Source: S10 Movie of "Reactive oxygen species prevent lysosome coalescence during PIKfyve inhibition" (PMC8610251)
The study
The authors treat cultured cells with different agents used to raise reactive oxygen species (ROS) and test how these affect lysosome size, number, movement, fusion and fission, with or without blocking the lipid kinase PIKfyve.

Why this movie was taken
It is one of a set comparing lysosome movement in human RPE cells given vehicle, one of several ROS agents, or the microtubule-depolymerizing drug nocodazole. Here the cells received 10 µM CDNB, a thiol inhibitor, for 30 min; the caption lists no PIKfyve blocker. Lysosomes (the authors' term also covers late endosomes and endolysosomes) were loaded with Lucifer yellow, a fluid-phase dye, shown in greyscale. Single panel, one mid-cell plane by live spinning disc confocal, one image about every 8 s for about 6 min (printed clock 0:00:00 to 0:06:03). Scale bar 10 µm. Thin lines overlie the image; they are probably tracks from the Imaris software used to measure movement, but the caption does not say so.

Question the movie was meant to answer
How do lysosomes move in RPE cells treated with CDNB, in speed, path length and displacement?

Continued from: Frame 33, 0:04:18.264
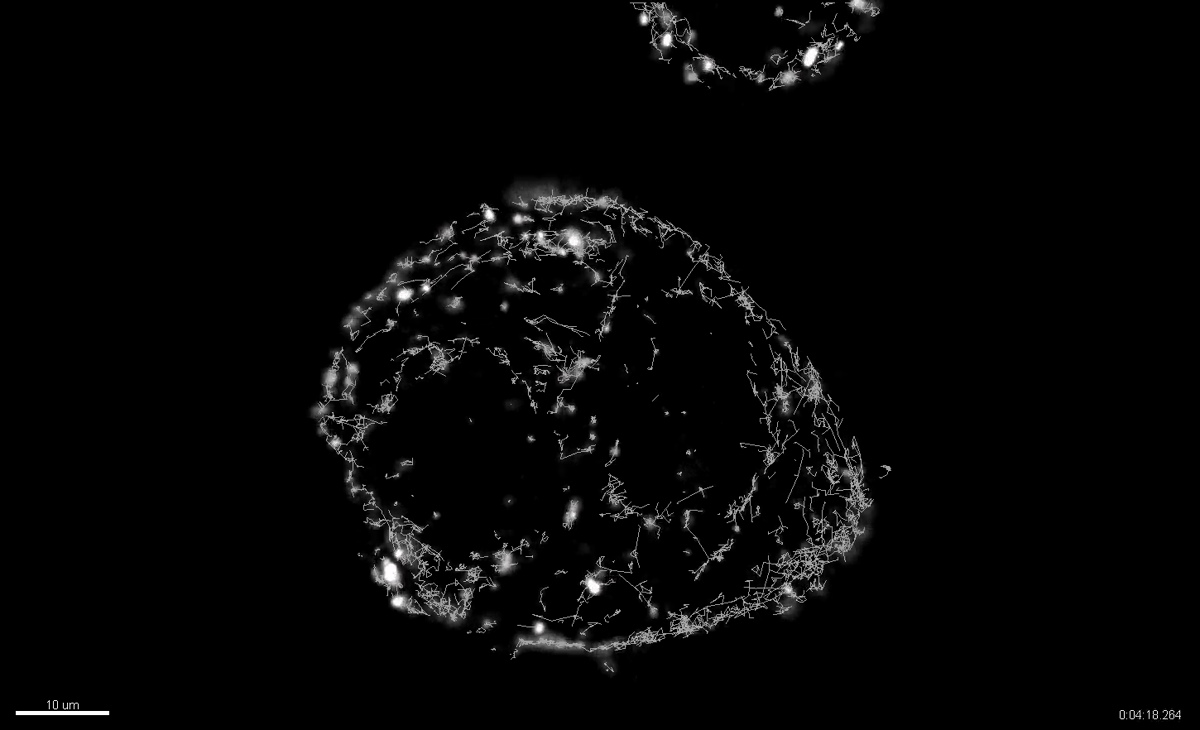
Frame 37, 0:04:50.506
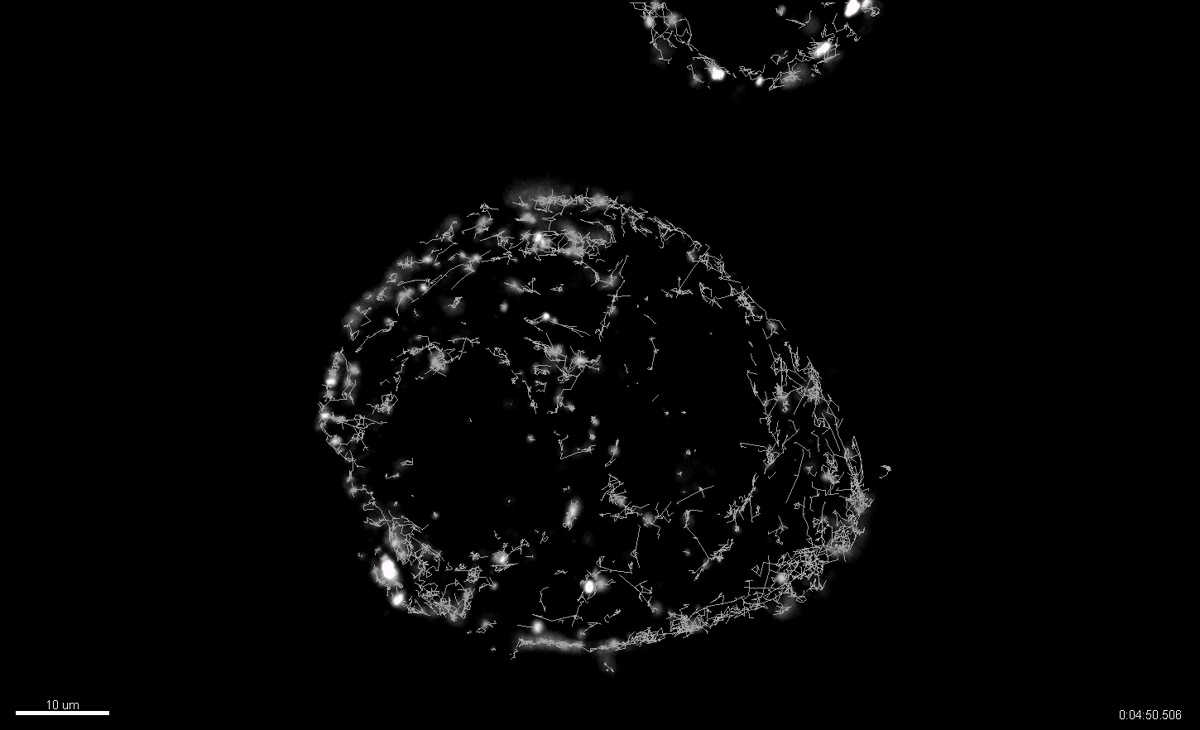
Lysosomes in the CDNB-treated cell are still touching and separating, and the lobed body near the lower margin now shows this directly. By 4:26 it resolves into two lysosomes roughly 1.8 µm apart, with a fainter third beside them. The two close up at 4:34 and stand about 1.3 µm apart again at 4:42. This argues against completed fusion at 4:18 and favours repeated, reversible contact. At the end one member is bright beside only dim signal; partial exit from the plane explains this more simply than content mixing. The lysosome long parked at the lower margin jumps about 1.7 µm at 4:26 and is nearly back by 4:34, as if held by a tether or pulled by opposing motors.

In the neighbouring cell, the larger body that had slid along the edge barely moves until 4:42, then returns nearly 2 µm in 8 s (about 0.2 µm/s), consistent with another motor-driven reversal. Another lysosome brightens along the edge with about 1 µm of shift.

In the main cell, bright upper-margin and upper-left lysosomes fade. In the upper interior, two small lysosomes about 1 µm apart appear by 4:34 and so far hardly move, probably through changes in depth. The large lower-left bodies remain nearly fixed, so confinement and transport persist side by side.

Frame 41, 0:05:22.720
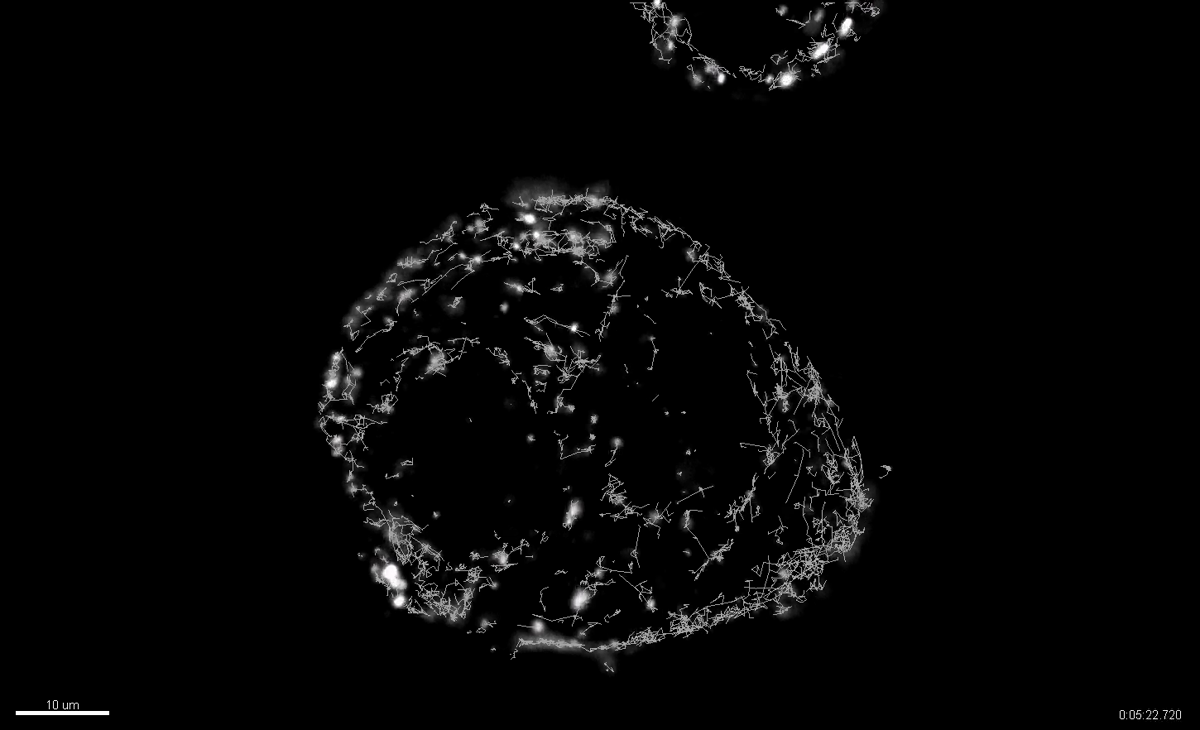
Two lysosomes run in tandem through the interior of the CDNB-treated cell: the upper-interior pair that had hardly moved travels along closely parallel drawn paths, about 1 µm apart, the brighter one behind. It covers about 3.2 µm, speeding up to about 0.14 µm/s before slowing, and overlaps its leader by 5:22. Shared heading and spacing suggest travel on one microtubule or a physical link, with motors re-engaging after a stall.

In the upper cluster, two spots already about 1 µm apart at 4:58 draw together at 5:06, then stand roughly 2.4 µm apart by 5:22. Touching and parting explains this better than fission. Near the lower margin, the pair separates to just over 2 µm by 4:58. Its dimmer, elongated member then divides into two spots about 2 µm apart by 5:14; one stays behind, and the other merges into one elongated body with the bright lysosome by 5:22. Fission followed by fusion would look like this, but three bodies were already visible there, so overlap and regrouping remain simpler.

A bright lysosome sits above the lower-left cluster from 4:58 to 5:14, then vanishes as the largest body gains a lobe. It may have joined the cluster, but leaving the plane is as likely.

In the neighbouring cell, a bright body elongates by 5:14 and ends nearly 2 µm along the edge, so transport continues there too.

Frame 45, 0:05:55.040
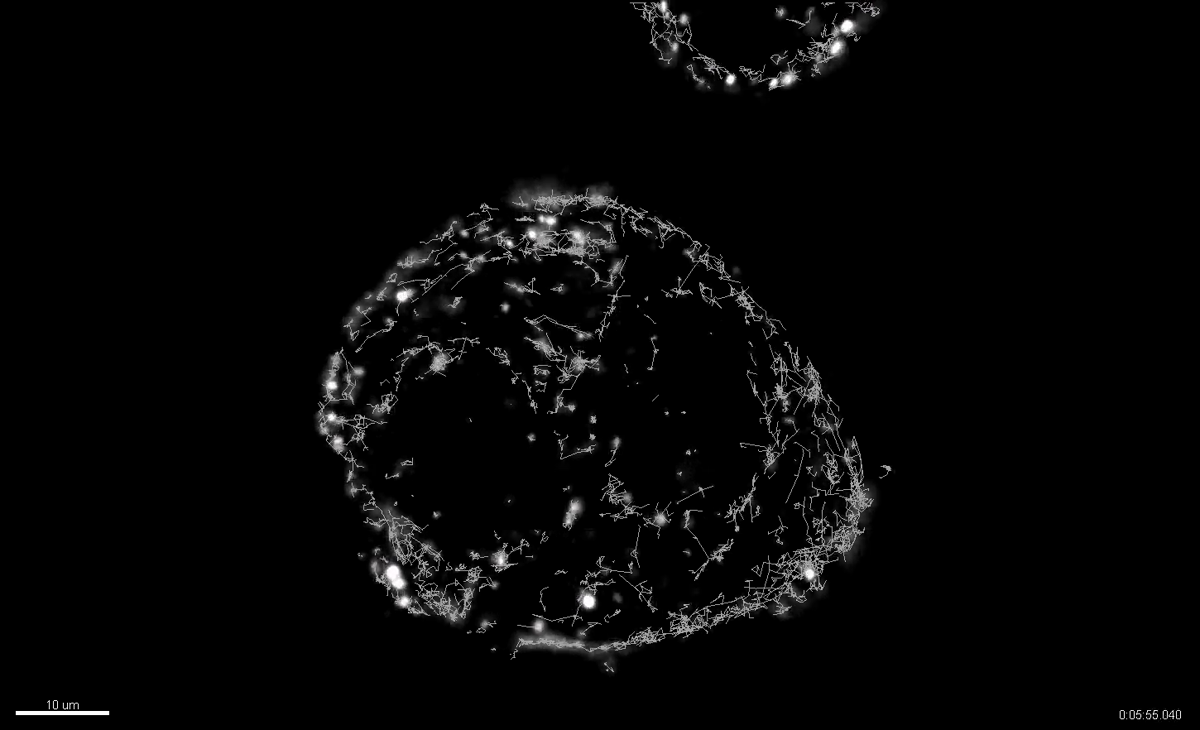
Lysosome transport has not run down in the CDNB-treated cell after nearly six minutes. In the upper cluster, one bright lysosome holds nearly still until 5:39, then jumps about 1.8 µm in 8 s (about 0.2 µm/s), probably motor-driven, and ends as a close pair; fission or a neighbour entering the plane could explain that. The upper-interior pair stalls until 5:39, then creeps about 1 µm further in 16 s, dimming but again visible as two, so its meeting left the members separate.

Near the lower margin, the elongated body becomes one compact, bright lysosome that hops back and forth by up to 1 µm between images. It looks about a quarter larger than the bright member did alone, so the partner more likely overlaps or has fused with it than left the plane; saturated signal and focus keep this open. The lower-left bodies remain distinct apart from two touching, and a lysosome appears above them only from 5:31 to 5:39. If it is the earlier visitor, depth changes explain that disappearance better than joining the cluster.

In the neighbouring cell, one lysosome moves over 1 µm along the edge by 5:39, then stops; another bright body resolves into two by 5:47. Brightening at the upper-left and lower-right margins probably reflects entry into the plane.

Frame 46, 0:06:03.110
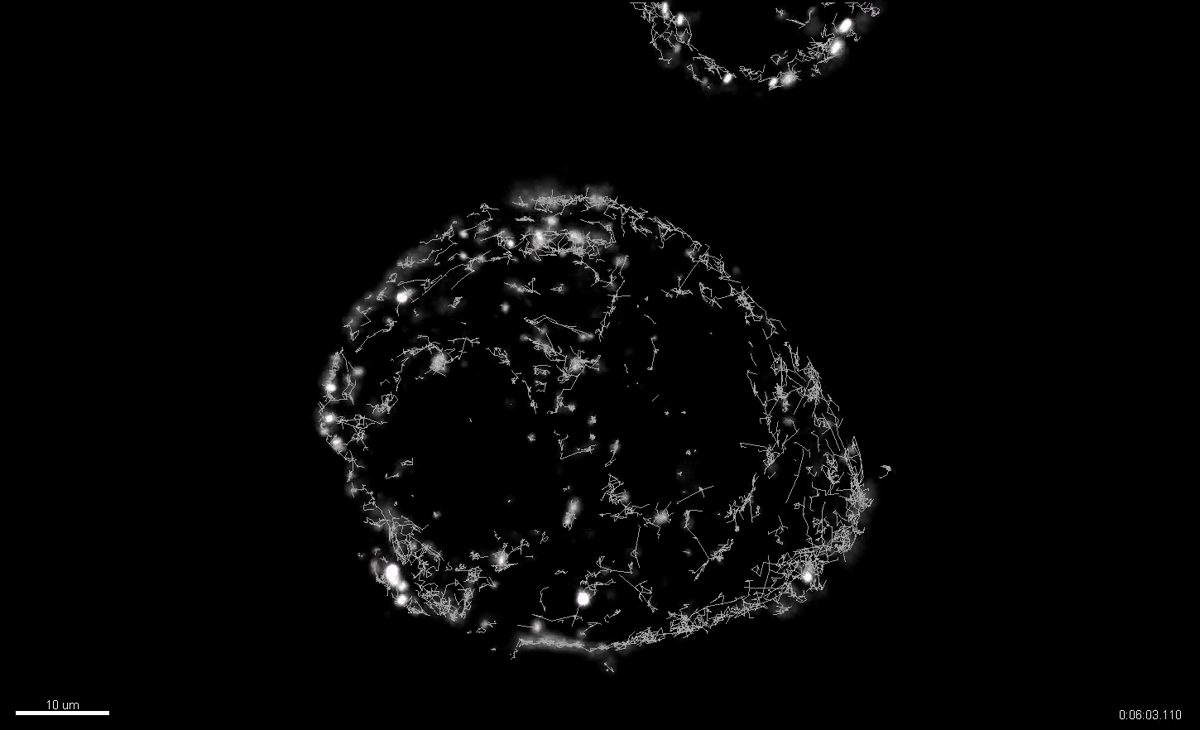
Lysosomes in the CDNB-treated cell mostly make small moves in the last 8 s, which is ordinary for one interval here, because jiggling outweighs runs throughout. The compact, bright lysosome near the lower margin shifts about 0.6 µm and stays single, so overlap or fusion with its partner is still undecided. The upper-interior pair edges about 0.3 µm along its path, still two. The lower-left bodies stay distinct and shift by about 0.6 µm or less. Bright lysosomes in the neighbouring cell mostly move about 0.4 µm or less, too little to separate from jiggling.

The upper cluster changes most. Its close pair is reduced to one dim lysosome, while a bright one just below ends about 1 µm from where its nearest candidate stood. That lysosome may have shifted while a pair member left the plane, or the member may have moved down; neither shows fission or fusion.

Overall, directed runs, typically 0.1-0.2 µm/s, persisted under CDNB among largely stationary lysosomes, with reversals limiting displacement. Whether CDNB altered this needs the vehicle movie.

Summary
Human RPE cells given CDNB, which attacks thiols, inhibits thioredoxin reductase (PMC10419047) and raises ROS, keep many Lucifer yellow-loaded lysosomes, densest along the cell margin. In mammalian cells generally, kinesin and dynein move these organelles along microtubules, and contact allows fusion while fission keeps them small.

Transport was uneven but lasted throughout. From the start to 0:17, one lysosome ran about 3.6 µm; its identity after that is uncertain. Around 1:29 another crept along the margin. From 2:33 a lower-interior lysosome ran about 3.4 µm in 16 s, stalled, then left on a new heading by 3:38. A dim lysosome ran 2.5 µm from 3:46 to 4:02. Two lysosomes near the lower margin touched from 4:02, parted at 4:26 and again by 4:42, and ended as one larger body from 5:31. An upper-interior pair ran 3.2 µm in tandem between 4:50 and 5:22, then crept on. The largest lower-left body stayed nearly fixed to 6:03, while smaller ones beside it shifted by up to about 1 µm.

Many lysosomes appeared or vanished, probably by crossing the optical plane. No fusion or fission was established, and motors were inferred.

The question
The movie answers this partly. Lysosomes mix confined jiggling with short directed runs of roughly 1.5-4 µm, typically averaging 0.1-0.2 µm/s and briefly near 0.3 µm/s, alongside creep near 0.05-0.07 µm/s. Reversals make path length exceed net displacement, as when opposing motors share a cargo (PMC10662051). The best evidence is 0:00-0:17 (sustained run), 2:01-2:25 (out-and-back movement), 2:33-3:38 (run, stall, new heading) and 4:50-5:22 (tandem run).

These are estimates from selected bright lysosomes. Sampling every 8 s hides brief bursts and reversals, so speeds and paths are probably underestimated; loss from the plane cuts tracks short. The drawn lines carry no numbers.

Linking spots the same way across the set, steps over 0.8 µm in 8 s made up about 8-10% here, 9-14% in the vehicle movie and 1% or less in the nocodazole movies (5 and 10 µM). So the long moves probably need microtubules, and CDNB left them largely intact. With one movie per condition and automatic linking that can swap neighbours, a modest slowing cannot be excluded.

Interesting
1. An elongated lysosomal signal, roughly 1.5-3 µm long, stays almost fixed in the central lower interior throughout. At times it resolves into two to four units that rearrange, so it is probably a tethered row of small lysosomes rather than one tubule. I am fairly sure of its persistence, less of what holds it. Super-resolution LAMP1 imaging with an ER marker would test this.

2. The group near the lower margin, three bodies rather than two at times, parts and meets repeatedly, ending as a single bright body about 1 µm from one starting position and about a quarter larger than its bright member was alone. This may mark a docking site or microtubule crossing where lysosomes kiss or eventually fuse. I am fairly sure of repeated contact, unsure of fusion, since saturation and focus affect apparent size. Fast 3D imaging with two separately loaded dyes and labelled microtubules would show whether contents mix.

3. Two lysosomes about 1 µm apart travel together for over 3 µm in the upper interior, overlap, then appear as two again. They may share a microtubule or be physically linked; a thin tubule joining them would be below resolution. I am confident of the tandem movement, not its cause. Membrane-labelled, faster imaging would decide.

4. Two lysosome-poor areas flank a strip of lysosomes throughout. The cell may have two nuclei or a lobed nucleus, with lysosomes gathered between them near the microtubule-organizing centre. Confidence is low, since a large vacuole would also exclude lysosomes. DNA and pericentrin staining would decide.

